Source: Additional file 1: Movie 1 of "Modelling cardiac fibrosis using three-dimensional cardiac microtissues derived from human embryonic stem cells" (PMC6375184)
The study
The authors differentiate human embryonic stem cells (H9 line) into cardiomyocytes and mesenchymal stem cells, combine them into 3D cardiac microtissues, and test the effects of TGF-β1 and other pro-fibrotic substances on these.

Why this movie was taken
It is part of the basic characterisation of the cardiomyocytes before any 3D culture. Cells on Matrigel-coated plates were differentiated by manipulating Wnt signalling (CHIR99021 for 2 days, then Wnt-C59 for 2 days). No TGF-β1 or drug treatment is described for this culture. The text cites the movie when describing cultures about 8 days after the start of differentiation; the related still image is labelled 10 days, so the exact day is unsure. Single panel, transmitted light, with no fluorescent marker evident. The printed bar reads "100 pixel"; the physical scale, frame interval and duration are not stated.

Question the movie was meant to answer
What do the differentiated cells look like in culture, and does anything in the field change or move over the recording; if so, where and with what pattern in time?

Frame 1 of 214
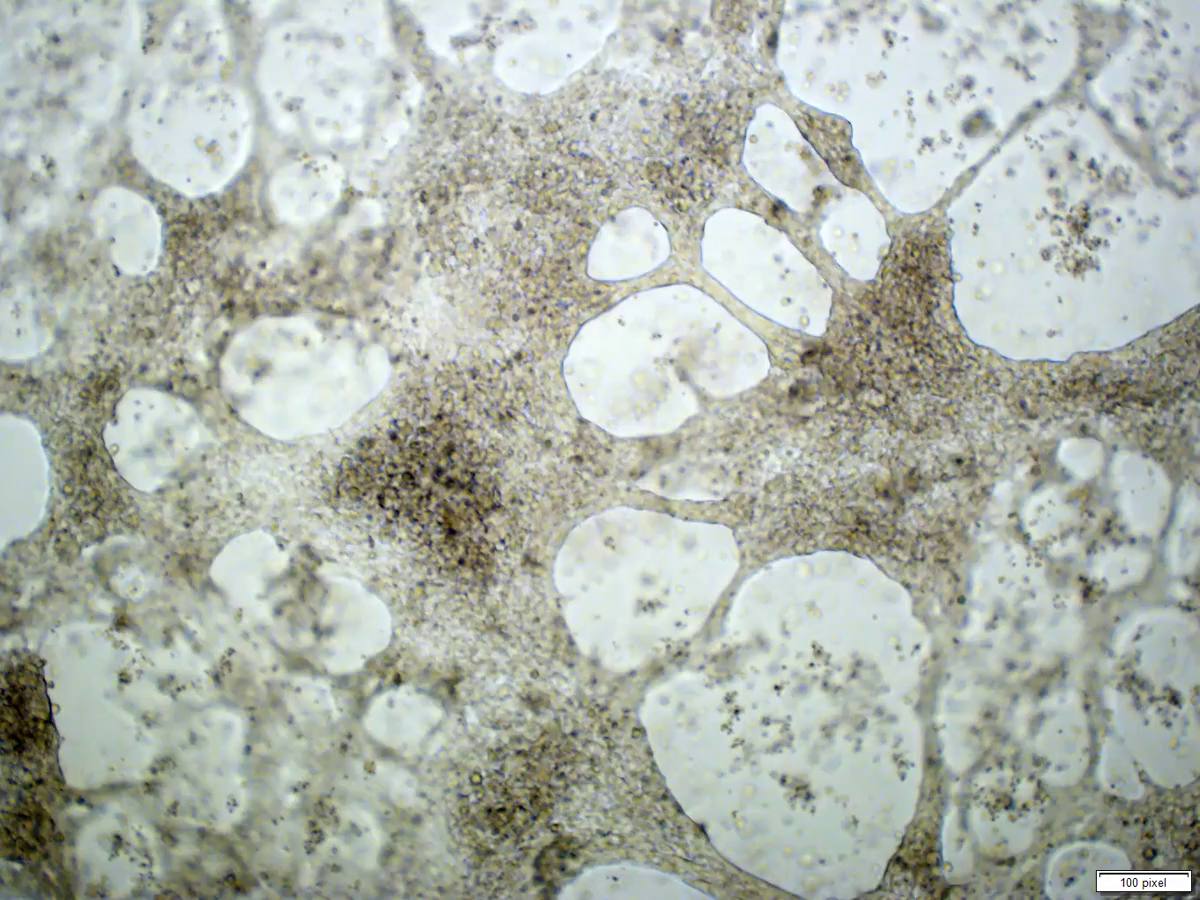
Human embryonic stem cells have been pushed toward heart muscle here by switching Wnt signalling on (CHIR99021, which favours mesoderm) and then off (Wnt-C59, which favours cardiac fate), and about a week later they form a connected tissue rather than scattered cells. A continuous, crowded sheet is drawn out into cords and thin bridges around rounded, cell-poor openings. The smooth, taut rims and narrow straps suggest that the cells adhere strongly to one another and pull on the sheet, probably having retracted from parts of the Matrigel. Without a label, contrast comes from thickness and scattering, so the darkest patches are probably multilayered cell mounds. Granular clumps in the openings are probably dead or shed cells, which are common in this kind of differentiation.

In young cardiomyocytes generally, spontaneous depolarisation lets calcium in, calcium activates actin–myosin sliding in the sarcomeres, and gap junctions pass the excitation to neighbours, so a connected sheet can beat as a unit. The recording asks whether this one does: rhythmic, shared tugging of the straps and rims would indicate coupled contraction, whereas slow drift would point to migration or remodelling. One still frame shows architecture only; it cannot establish beating, or which cells are cardiomyocytes.

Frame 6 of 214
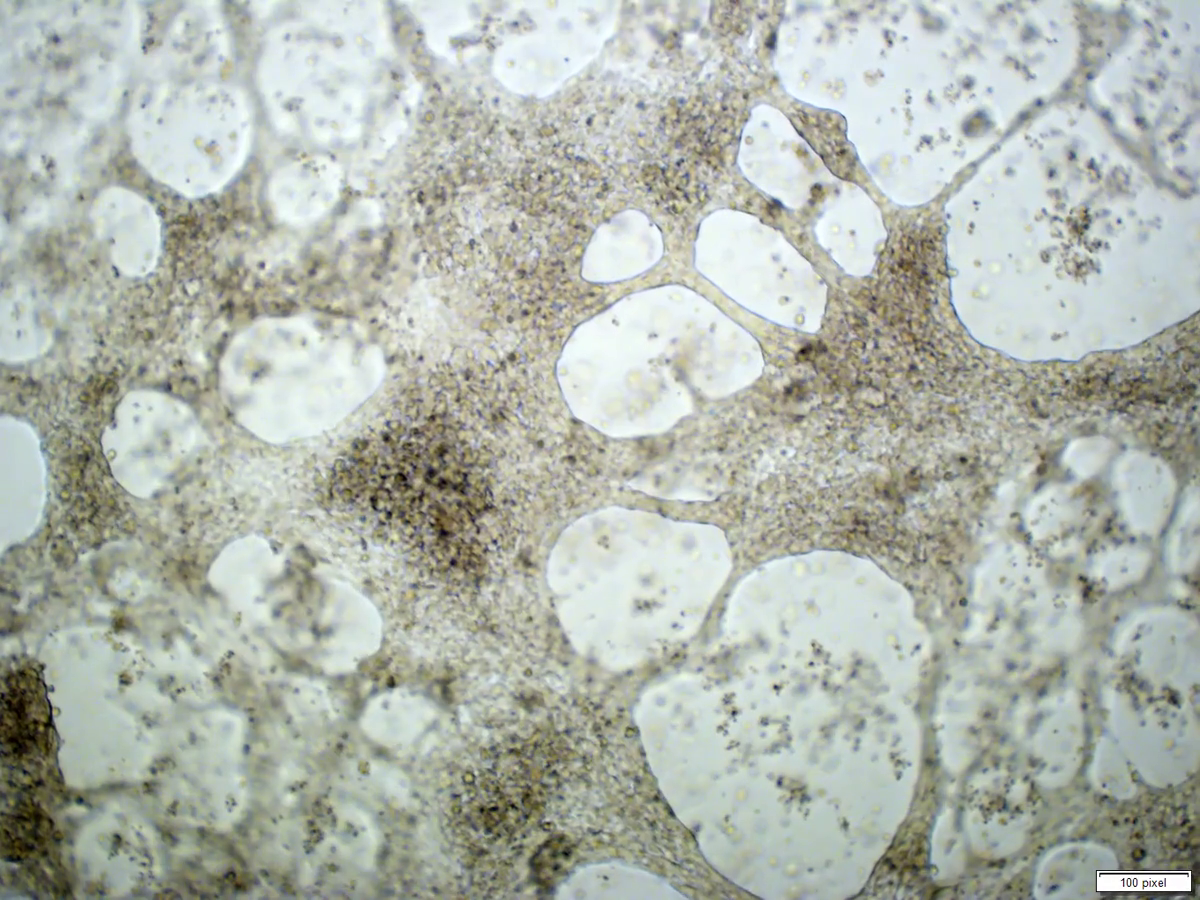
The connected sheet is being drawn in two opposite directions by force generated within it. Its central part, including the thick dark mound and the straps between the openings, shifts toward the left flank, while the broad arm of tissue beyond the central openings shifts the other way, toward the right margin, and at its outer end moves even farther than the mound. Tissue in the lower right corner moves inward. The loose clumps inside the large openings and the upper-left openings stay almost still, which argues against a stage or camera shift and fits force carried through cell–cell junctions and anchored unequally to the Matrigel.

The displacement builds progressively and, around the mound and along the arm, has not reversed. The straps keep their shape and no cells change neighbours, so this looks like elastic strain rather than migration. A likely source is actin–myosin shortening in cardiomyocytes at more than one site, but one excursion could equally be relaxation from a contraction already under way when recording began. A return stroke followed by regular repeats would support beating.

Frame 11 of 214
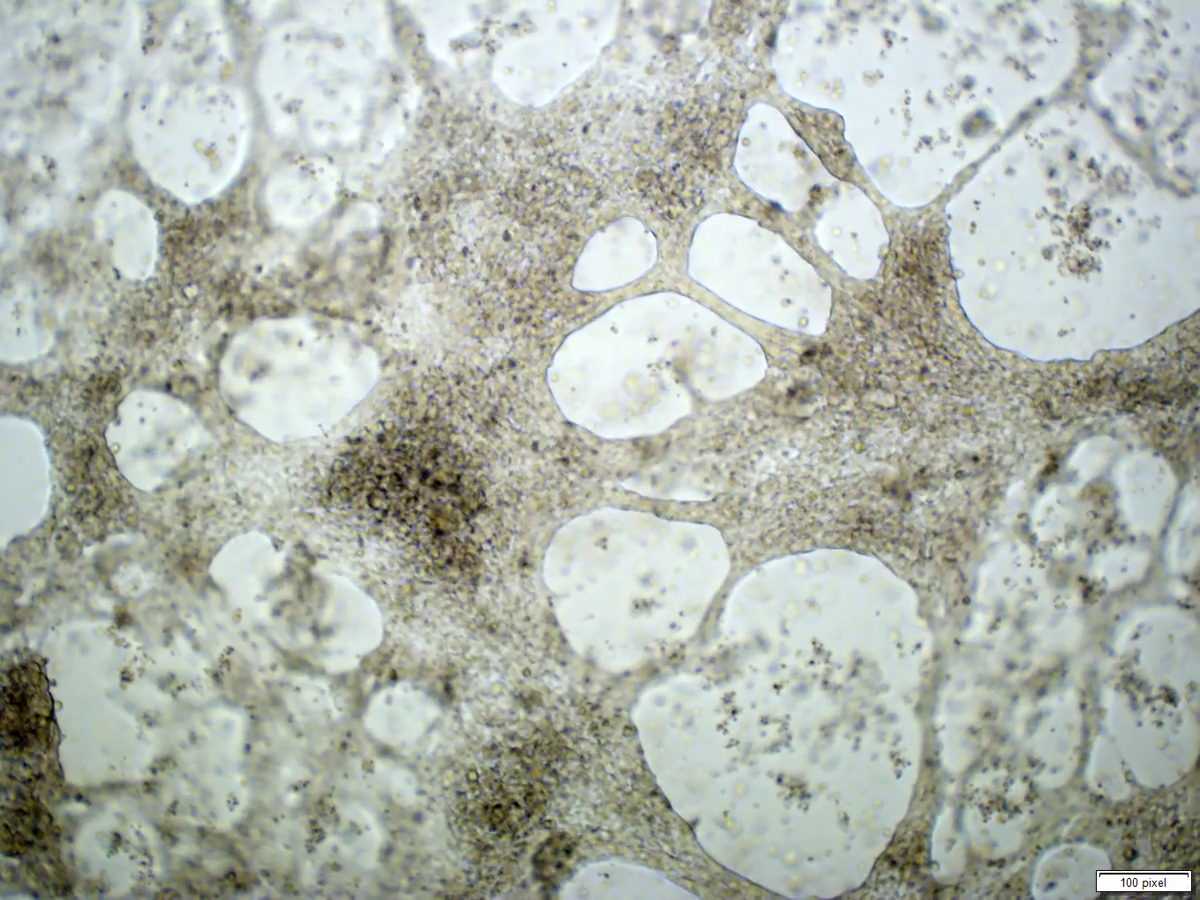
Cells in at least two regions are probably shortening at nearly the same time, stretching the tissue between them. Cells around and to the left of the central dark mound draw the mound and the near rim of the large central opening leftward and make the openings above sag toward it. Meanwhile the right arm is drawn toward the right margin, carrying the opening's far rim slightly outward. The central opening is therefore stretched from both ends, and the opening beside the mound narrows. The dense lower-left mass shifts too, by a smaller amount, upward along the sheet.

Two opposed pulls that peak together, near frames 9–10, favour active contraction over the release of an earlier one, although relaxation elsewhere could add to it. The plateau is short: rims left of the mound peak first, near frame 8, and are already moving back right, and the mound has just begun to follow by frame 11. This is the expected onset of recoil as actin–myosin force falls in stretched, anchored tissue, but the return is only beginning, so rhythmic beating remains unproven.

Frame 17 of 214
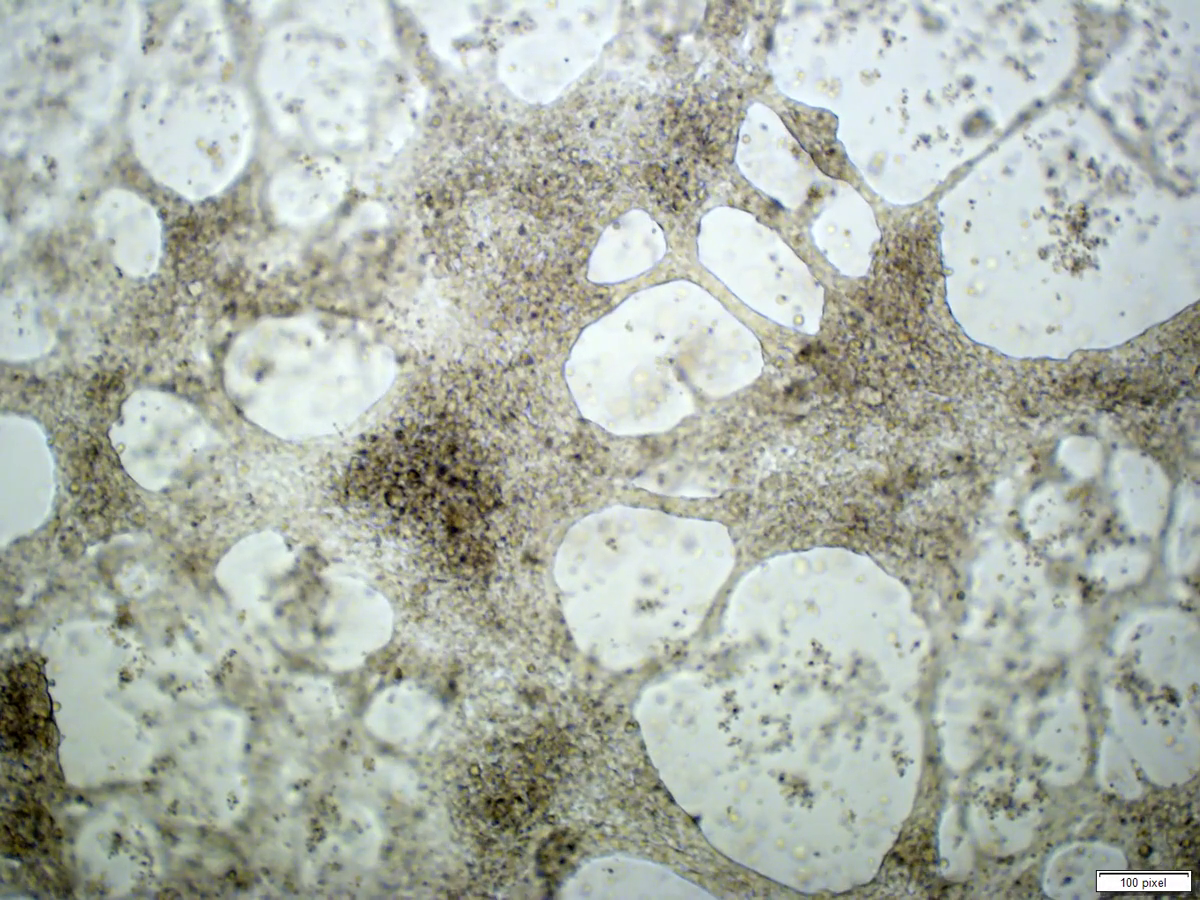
The pull is letting go on both sides of the central opening. The mound and the opening's near rim move back to the right, the opening beside the mound widens again, and the openings above lift slightly, while the right arm and the far rim move back to the left. Recoil starts briskly and slows by about frames 15–17, as expected when actin–myosin force falls and stretched neighbours spring back against viscous drag. This is the full return stroke, so the strain is at least partly reversible, which favours contraction over migration.

The leftward movement beyond the opening is therefore most simply relaxation: that tissue had been drawn right when the mound was drawn left, and both now return together, squeezing the opening from its two ends. Rims left of the mound also continue rightward, as their earlier recoil predicts. No new contraction is needed to explain any of this, although motion alone cannot exclude one. One stroke and return fit a beat, but rhythm still needs repeats.

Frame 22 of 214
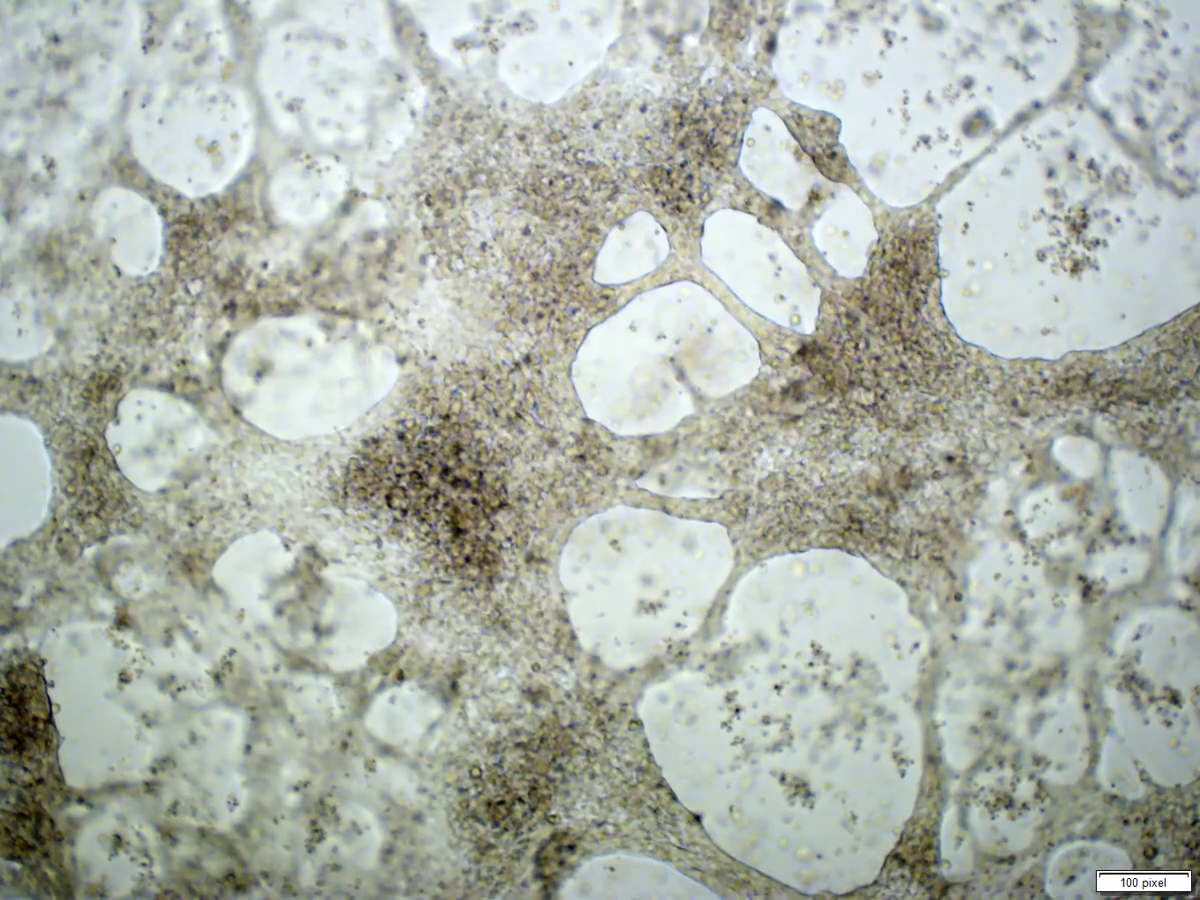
The tissue around the central mound is finishing its relaxation, while its left flank has already turned round. The mound and the near rim of the central opening creep the last part of the way right and come to rest near frames 20–21. Rims left of the mound reach their farthest right near frame 18 and then move back left. They led the first stroke too, so these cells are probably beginning the next contraction, although slow, viscous recoil of the flank could look similar at first.

The right arm is still letting go: it moves left by roughly another third of its full stroke, taking the far rim with it, so the central opening becomes narrower than at the start of the recording. This continues the recoil already under way rather than showing a new contraction on that side. By frame 22 the mound has barely begun to move left, so a second beat is suggested at the flank but not yet shown for the sheet.

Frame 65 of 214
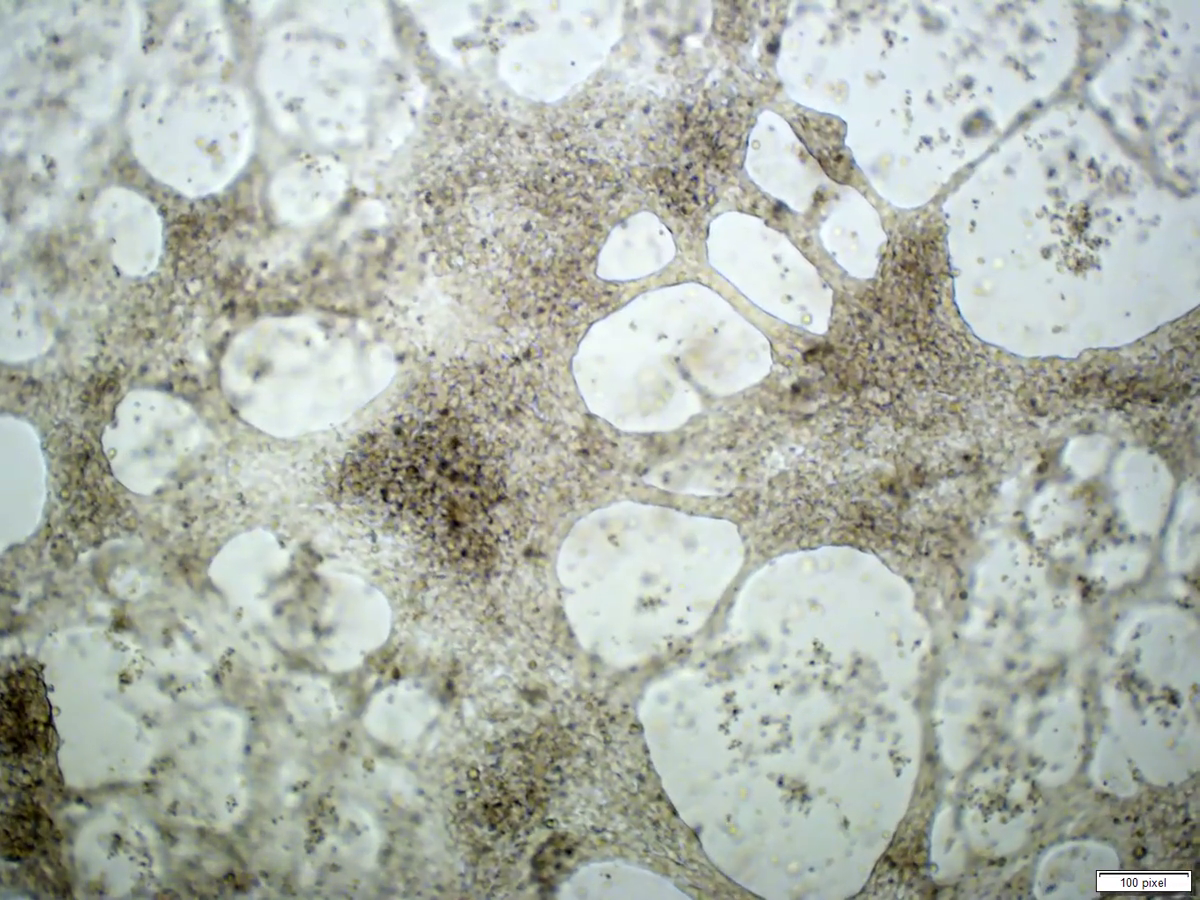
The tissue is now beating: cells around the central mound contract and relax twice more, repeating the frame 1–22 stroke. The near rim of the central opening is pulled toward the mound to peaks near frames 31 and 51, with the openings above sagging, and recoils after each to rest near 43 and 63. Peaks near 9, 31 and 51 give intervals of 20–22 frames. Repetition along the same path strongly favours cardiomyocytes driven by recurrent calcium release over migration or a single relaxation.

The right arm beats as well, pulling the other way with an even larger stroke, and the dense lower-left mass shifts up and down once per beat by about a third of the mound's excursion. The far rim peaks outward near 28 and 49, then swings inward by 35 and 55 while the mound is only beginning to recoil. The right side therefore lets go a few frames early, which makes a second contractile region with its own timing probable. Cords and openings keep their connections, so the offset from frame 22 probably reflects beat phase rather than remodelling.

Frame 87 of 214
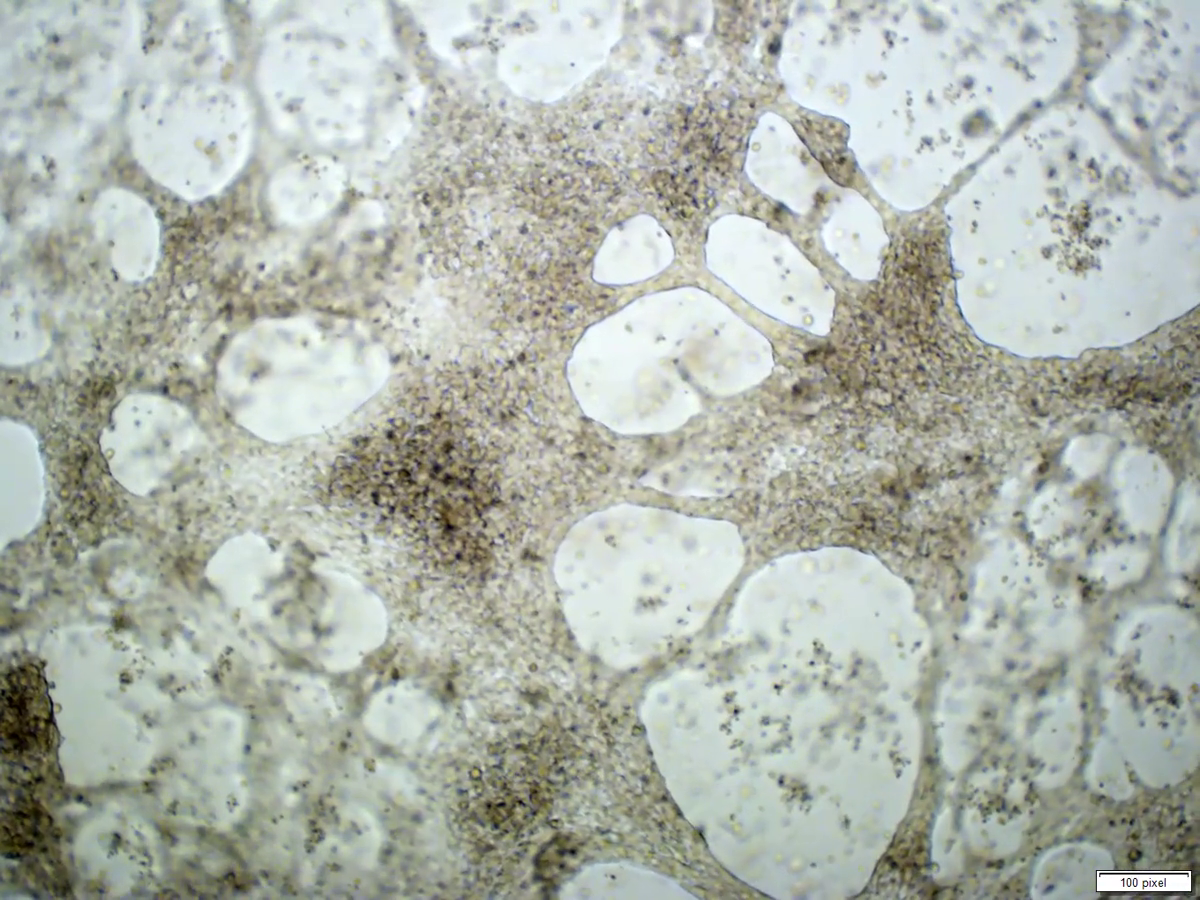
The tissue keeps beating with its rhythm intact, completing another contraction and relaxation without visible remodelling. The central opening's near rim is pulled toward the mound until about frame 72, while openings above it sag; that displacement has recovered by frame 83, and by 87 a new pull is well begun. Peaks near 9, 31, 51 and 71 give intervals of 20–22 frames, as expected from recurrent pacemaker-like depolarisation, although the rate in seconds is unknown.

Tissue beyond the opening runs slightly ahead of the mound rather than behind it. The far rim is farthest out by 68–69 and has swung inward by 76, when the near rim is only part-way through its recoil. This lead recurs, and has lengthened by a frame or two over three beats, so the two sides may be loosely coupled contractile regions rather than one rigidly timed unit. Spread of excitation through gap junctions and elastic pulling through the straps could both contribute.

The straps and openings keep their connections, so the small offset from frame 65 reflects the next beat's early phase, and cell junctions are withstanding repeated loading.

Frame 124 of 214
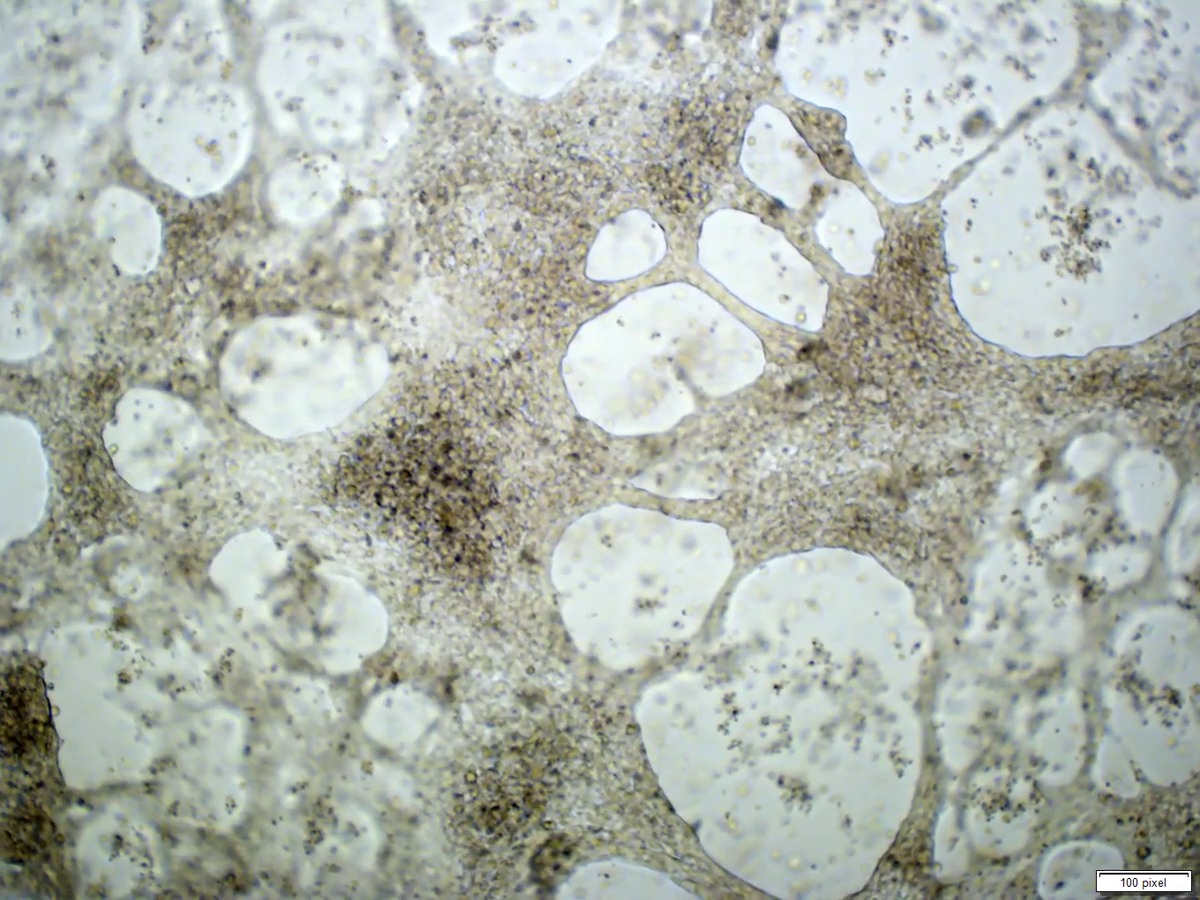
The tissue is still beating, but it fails to relax fully after one beat and the next arrives early. Cells around the mound pull the near rim in by about frame 91, on time, then give back only about a third of that stroke by 100–103. The right arm also lets go only partly, yet the lower right corner and the lower-left mass complete a full return in the same frames, so beating did not stop. A new pull then peaks at 106–107, about 15 frames after the last instead of 20–22, followed by a full recoil to rest near 118; by 124 the next pull has started, first on the left flank.

Persistent tension in part of the sheet could come from slow calcium removal or from cell groups briefly out of step; neither was recorded. In the early beat both rims of the central opening reach their peaks together, so the right side's earlier lead disappears, as if the mound had caught up. Irregular intervals are known in human embryonic stem cell-derived cardiomyocytes [PMC6773847]. The straps and openings persist, arguing against tearing or migration.

